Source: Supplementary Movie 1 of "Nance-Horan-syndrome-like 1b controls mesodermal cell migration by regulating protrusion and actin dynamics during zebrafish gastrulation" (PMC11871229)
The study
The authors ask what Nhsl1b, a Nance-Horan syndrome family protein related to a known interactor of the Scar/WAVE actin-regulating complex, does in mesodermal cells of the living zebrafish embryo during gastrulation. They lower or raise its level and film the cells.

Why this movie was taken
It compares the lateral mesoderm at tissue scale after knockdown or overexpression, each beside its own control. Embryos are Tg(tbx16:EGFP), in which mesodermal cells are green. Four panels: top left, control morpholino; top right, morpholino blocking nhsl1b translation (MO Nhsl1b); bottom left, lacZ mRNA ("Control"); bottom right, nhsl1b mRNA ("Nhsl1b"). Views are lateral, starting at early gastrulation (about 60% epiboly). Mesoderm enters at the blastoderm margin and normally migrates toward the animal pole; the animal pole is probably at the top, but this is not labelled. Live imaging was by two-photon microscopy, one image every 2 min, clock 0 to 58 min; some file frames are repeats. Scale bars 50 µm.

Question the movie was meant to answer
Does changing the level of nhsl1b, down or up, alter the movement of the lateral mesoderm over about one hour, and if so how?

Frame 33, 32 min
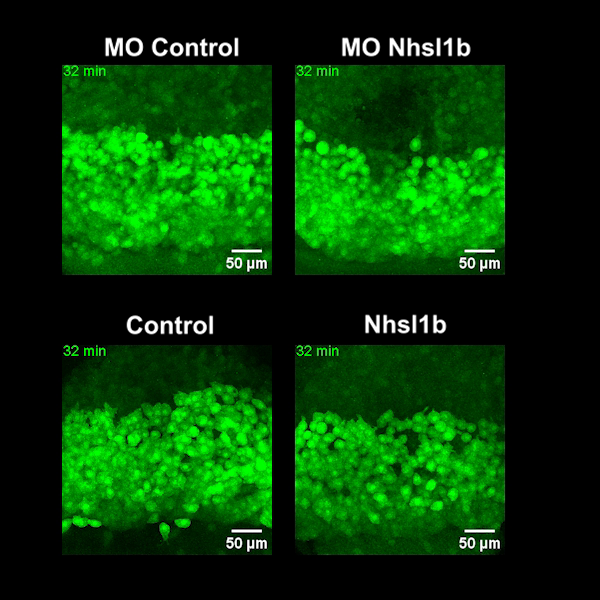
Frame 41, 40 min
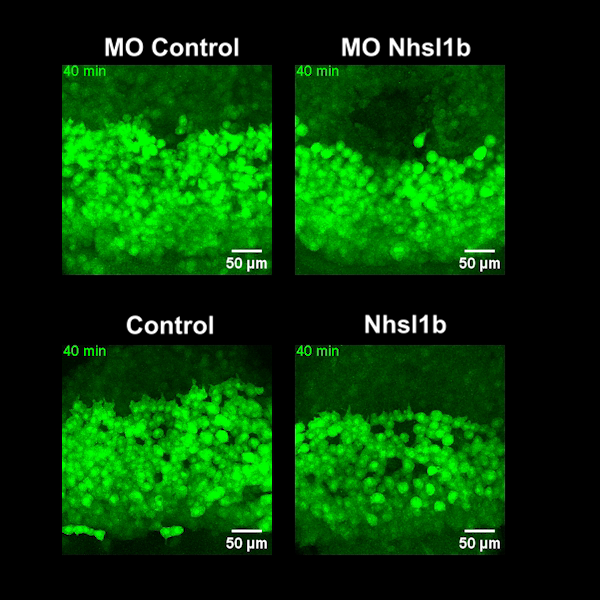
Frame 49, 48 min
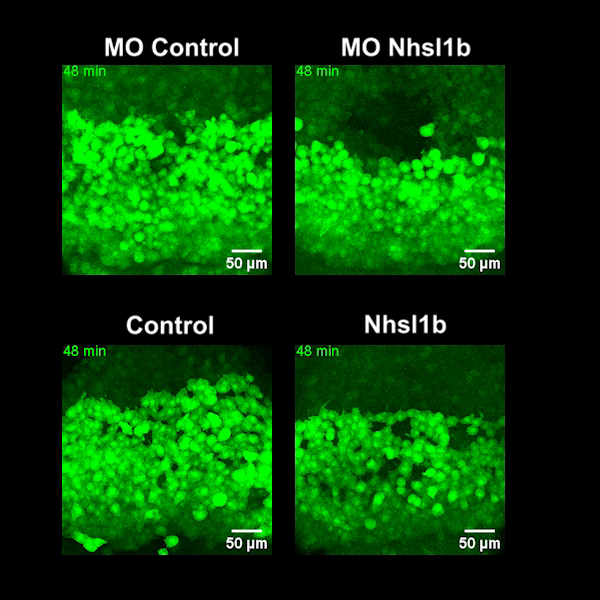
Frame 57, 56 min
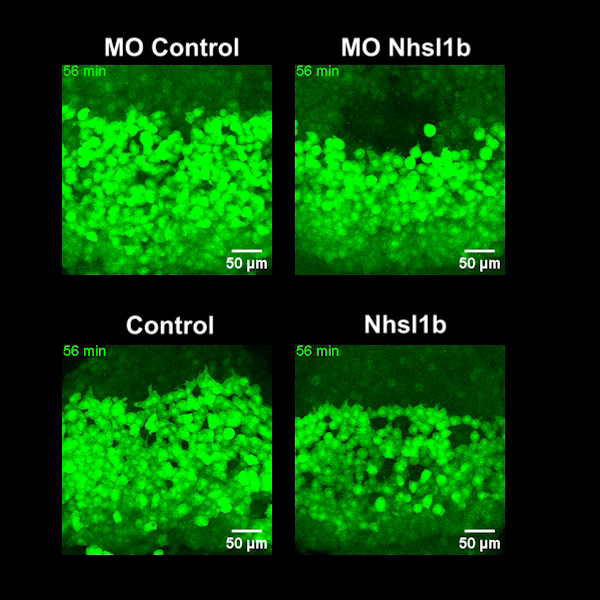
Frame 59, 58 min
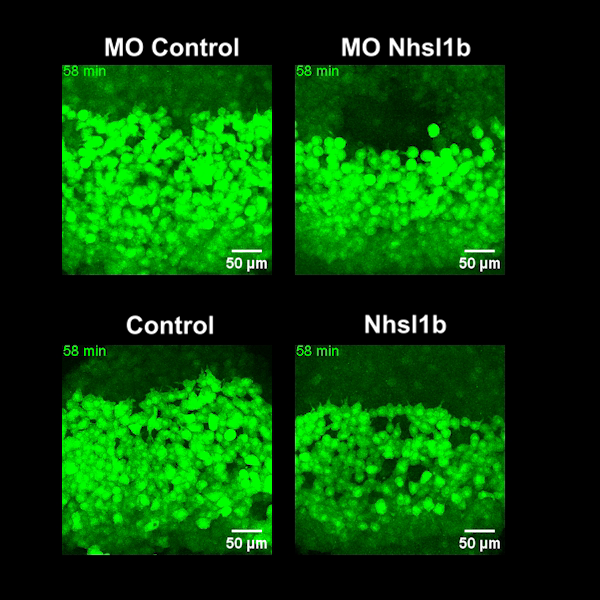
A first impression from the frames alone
Overexpressing cells form a thin connected front bridging several gaps. Seen: from about 40 min the front is a nearly level row, often one cell thick, over several spaces separated by thin cell links. The row stays continuous while the spaces narrow, reopen and change neighbours. Gaps also occur in controls, but this bridged arrangement is most developed here. Inference: leaders may stay attached laterally while losing contact with followers, so the row could be under tension; alternatively, unlabelled or deeper cells may occupy the spaces.

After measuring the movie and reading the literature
One-cell-thick front bridges gaps in migrating mesoderm
In the one filmed fish embryo given extra Nhsl1b, the leading edge of the migrating mesoderm becomes a nearly level, one-cell-thick chain over three dark spaces, but a similar chain appears in a control embryo printed in the same paper, so the extra Nhsl1b cannot be named as the cause.

Not testable here: replicate overexpressing or lacZ embryos, whether unlabelled cells fill the gaps, and tension. The test for leaders pulling away from followers did not support that idea. What follows concerns one embryo.

What is seen is solid. In the single embryo filmed after nhsl1b mRNA, the mesoderm front becomes by about 40 min a nearly level chain of touching cells, one deep, over three dark spaces. At the end about 30% of its front is roofed over a gap, against 5-11% in the three other embryos over three thresholds, and its front is the smoothest. With a fixed brightness offset, front gaps total about 2,700 um2, against 149-694 elsewhere, so display saturation is not the sole cause.

Several results restrain the claim. Its front gaps were already much larger than the others' in the first ten minutes. The morpholino control nearly closes the difference at one threshold late in the movie, peaking at 1,967 um2. Empty space behind the front is not unusual (20% against 22% in that control), although enclosed holes over the whole panel are larger. The automatic trace loses the row once, over one space.

How the bridges arise: one of three was an open notch whose two sides met across the top between 30 and 36 min. The other two were present earlier; one emptied and filled above a nearly stationary floor. I first read this as followers falling back and have withdrawn that. Front cells move no more clearly ahead of the cells 20 um behind than in the morpholino control.

Cause is untested. The printed figure is the same embryo mirrored, not a repeat. A Cas13d-only control in the supplement has a single-file arc over a large gap, and a rescued embryo has small roofed holes. Nhsl1b does sit at cell contacts and its excess lengthens protrusions, which keeps a specific role possible. The spaces contain no bright green cells; dim cells remain possible.

The source paper pictures the pattern without discussing it in the passages read; six searches found no description. I commit to ordinary loose packing plus sideways joining (0.65). Counting roofed gaps blind in the authors' 10 nhsl1b and 6 lacZ embryos would settle it.

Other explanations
(a) Raised Nhsl1b favours side-to-side over front-to-rear contacts, 0.15. For: Nhsl1b at cell-cell contacts; overexpression lengthens and prolongs protrusions (30 vs 28 cells); front smooths. Against: n=1; gaps already at frame 1; chain in a Cas13d-only control; no leader-follower separation specific to it; contacts never measured. (b) Row under tension, 0.08 as cause. For: straight level spans. Against: cells advancing at equal speed would look alike; no recoil or myosin data. Untested. (c) Gaps occupied by EGFP-negative or dim cells, about 0.12. For: no all-cell label. Against: only bright cells are excluded by; compatible with the other readings. (d) Control brightness or projection hiding their gaps: rejected as sole cause, but the late rise in MO Control at the relative threshold shows the measured contrast depends on display.

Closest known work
Nearest: PMC11871229 (source; opened, passages): same embryo pictured in Fig. 4A, slower front measured; left as new is only the description and count of roofed gaps. PMC9473572 (opened, passages): wild-type ventrolateral mesoderm moves fastest at its leading edge; bridged gaps not in the passages read. PMC11519390 (opened, passages): loss of the WAVE regulator CYRI makes Drosophila border cells detach and trail with unchanged E-cadherin; related idea of cohesion, different gene, tissue and geometry. PMC8478917 (opened, passages): NHSL1 overexpression slows single cultured cells; no tissue front. PMC5679751 (search result only, not opened): Toddler and mesendoderm migration.

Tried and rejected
Withdrawn after rechecking: that followers under C fell back about 20 um. A check's first-gap depth jumped from 15 to 32 um between frames 43 and 45 when something left the gap; the far floor did not move. Withdrawn: the equal 0.22-0.23 um/min leader-follower steps in Nhsl1b and lacZ, because the fixed grid did not follow the lacZ front; front-relative values vary by time window (lacZ 0.94/0.90, then 0.23/0.22). Rejected: splices; threshold or saturation as sole cause; a generally emptier tissue behind the front; Fig. 4A as a second embryo; level spans as evidence of tension (not discriminating). A check failed on an import; a check only found panel limits.

